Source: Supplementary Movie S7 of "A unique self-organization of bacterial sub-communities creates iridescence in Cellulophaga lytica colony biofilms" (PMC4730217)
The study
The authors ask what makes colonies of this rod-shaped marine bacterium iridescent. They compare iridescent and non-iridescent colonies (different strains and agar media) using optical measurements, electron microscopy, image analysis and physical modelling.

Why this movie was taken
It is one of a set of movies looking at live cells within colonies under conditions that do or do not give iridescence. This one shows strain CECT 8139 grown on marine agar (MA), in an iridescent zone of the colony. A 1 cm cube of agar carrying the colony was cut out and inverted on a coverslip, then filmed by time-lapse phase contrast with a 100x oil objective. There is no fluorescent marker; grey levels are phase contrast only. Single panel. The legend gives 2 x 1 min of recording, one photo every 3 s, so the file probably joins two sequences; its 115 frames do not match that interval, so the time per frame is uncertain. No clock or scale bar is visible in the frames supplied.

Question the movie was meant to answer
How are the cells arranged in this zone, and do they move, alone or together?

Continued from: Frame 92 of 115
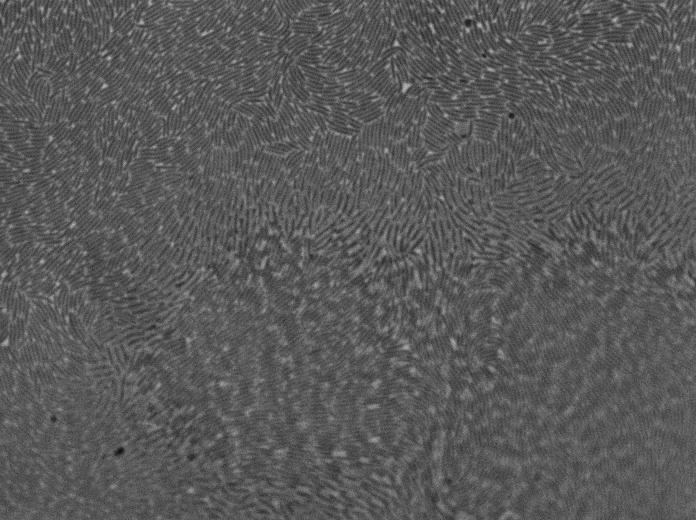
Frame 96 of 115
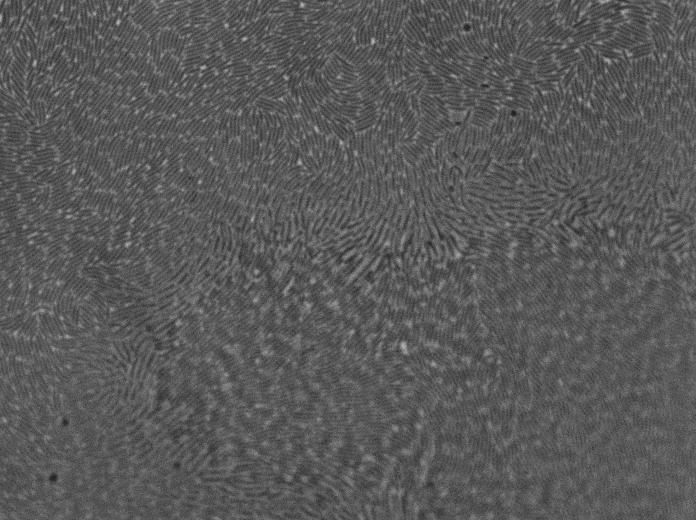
The crowded rods keep flowing, and the two dark bodies on the lower left now reveal local shear. The arch body runs left and slightly down at its new, faster pace, over two rod widths per frame, while the left-margin body creeps right, and by the last frame they have passed each other. What I described as convergence is thus better read as neighbouring parts of the layer, or layers at different depths, sliding past one another. A third small body to the right follows the arch body's direction far more slowly, so only a narrow part of the layer moves this fast.

The fan of rods broadens and sharpens, from nearly upright in its middle to oblique on its flanks, like splay in a nematic. Rods probably reorient there, though some of the extra clarity may be focus. Below it, the phase-bright thread drifts left together with the dark body of the former comet-shaped defect, whose descent almost stops, so the upright seam is not fixed. To its right the stream still runs up and to the left, roughly along the rods. The triangular gap near the top closes within a frame. The upper-right tracer barely moves, so flow stays local, as in collective gliding.

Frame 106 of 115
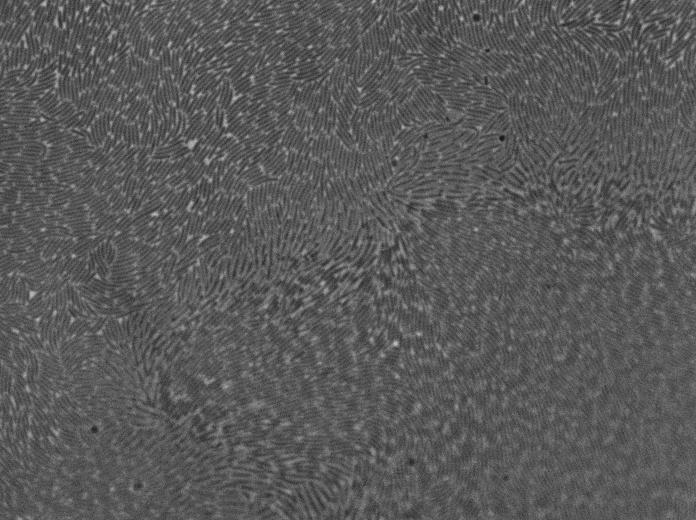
The crowded rods keep flowing, and the stream on the right now spreads over most of the lower right, still running up and to the left by about a rod width per frame. The fan narrows into a focal defect at the arch's right shoulder, on the upper edge of this stream. Its splayed rods give way to rows that converge on one point and spread from it to the right, while to its left, upright rods meet an oblique band below. The seam's phase-bright thread disappears, and the dark body that had descended beside it turns and begins to climb, as if the advancing stream had captured it. Curved, nearly horizontal rows become visible lower in the arch, though shifting focus may reveal part of this order.

The arch body speeds across the left margin, veering upward as it leaves. The left-margin body still creeps right as the third small body moves left and down, so shear continues without it. The upper-right tracer, nearly still before, now moves down and left with increasing speed, whereas the topmost one hardly shifts. Small gaps reappear on the left and near the top, mainly by the last frame. A boundary that moves as one flow invades another favours collective gliding over uniform agar relaxation, but single rods remain untraceable.

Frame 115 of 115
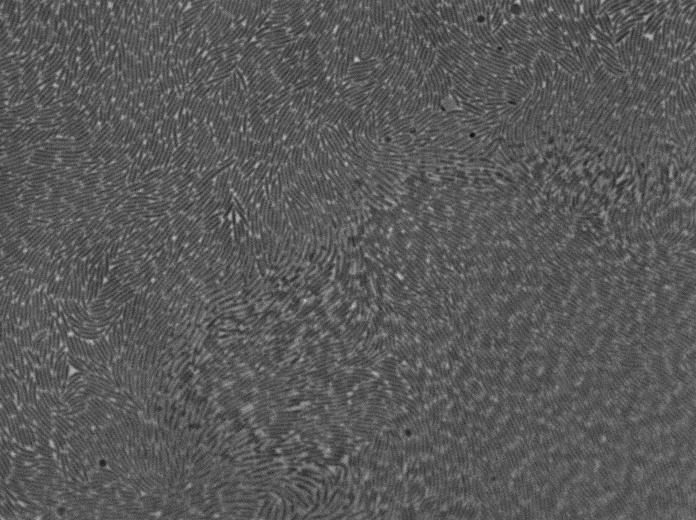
The crowded rods are still flowing at the end of the movie, in clearly different directions around the arch. The stream up and to the left still occupies most of the lower right, and the dark body it turned around climbs steadily at its edge, while the texture inside the arch still creeps left. The left-margin body stops creeping right and mainly descends, as the third small body passes below it to the left. The upper-right tracer moves left. A small elongated body above that tracer moves down and right, turning from upright to nearly flat, as shear between opposing flows would do.

The focal defect at the right shoulder loosens while rods at the arch's lower left splay into a new fan, so defects form and dissolve. On the crest's left, rods close into a tent around a small gap by the last frame.

In this view, then, local alignment coexists with collective movement, and in the stream that movement runs roughly along the rods, so they need not be locked in place to stay ordered. Gliding is the probable driver. Single-cell gliding and true speeds remain unresolved, and the image itself does not show iridescence.

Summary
*Cellulophaga lytica* rods in this colony form a crowded, nearly confluent layer whose local alignment survives while the cells move together. Stiff rods pack side by side, so neighbours share a direction that bends over many cell lengths; mismatches collect at defects and small gaps. In the related *Flavobacterium johnsoniae*, surface adhesins powered by the proton gradient drive gliding (PMC8986121), the probable motor here.

Frame 1 shows curved domains but is isolated by a switch of view. In frames 2–58, rods on the right, and more slowly at the left margin, slide along their own rows while the region left of centre stays still; the fastest rows advance roughly four to six rod widths without losing direction. At frame 59 the view changes, probably to the second recording. From there to frame 115 the sheet flows about ten times faster per frame in places. A stream from the lower right runs up and left at about a rod width per frame and widens, while the arch creeps left. Between them a comet-shaped defect bends and splits (71–74), rods fan out (86–96), and the fan gives way to a focal defect (106) that loosens (115). The dark body at the former defect descends, then turns and climbs after about frame 98. Real times are uncertain: each view has 57 frames, so one minute each would mean about one frame per second, not one per three.

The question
The movie answers most of it. The rods lie densely packed in aligned domains with curved boundaries, not in one uniform direction; frames 2–58 are too poorly resolved to judge order cell by cell.

Collective movement occurs in both views. Still and sliding strips in the first, and opposing flows in the second, exclude uniform drift. Where rows are clear, movement runs along or close to the rods' long axis, as gliding would. In a companion movie of the same strain on a medium without iridescence, less aligned rods show only a tiny shift of the whole field, so microscopy of a colony need not itself cause flow; agar deformation is still not excluded here. Movement of single rods is not answered, since none could be followed reliably. Phase contrast does not show iridescence; elsewhere, a gliding-negative mutant of this strain was almost non-iridescent (PMC3531331).

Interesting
First, defects move, split and dissolve while alignment persists around them. The layer may behave as an active nematic, refreshing its order by flow. I am fairly confident of the remodelling, less of the mechanism. Tracking defects and sparse fluorescent cells, with and without a proton-gradient uncoupler or in gliding mutants, would test it.

Second, rods slide along their rows at very different rates, slowly in the first view and fast in the second, and order survives both. Movement along the cell axis may be why a lattice can flow without scrambling; iridescence was conserved during rapid micro-colony movement in another strain (PMC3531331). I am confident of the sliding, not of why the rates differ, since depth, place or frame interval could differ. Fast confocal stacks with reflected colour recorded at the same spots would show whether colour survives.

Third, triangular gaps open where domains meet and usually refill quickly, for example in frames 71–80. Flow may expose space that neighbouring rods fill, limiting damage to the lattice. I am confident the gaps are brief, but not how they close: rods could slide in or rise from below. Faster imaging in three dimensions would tell.

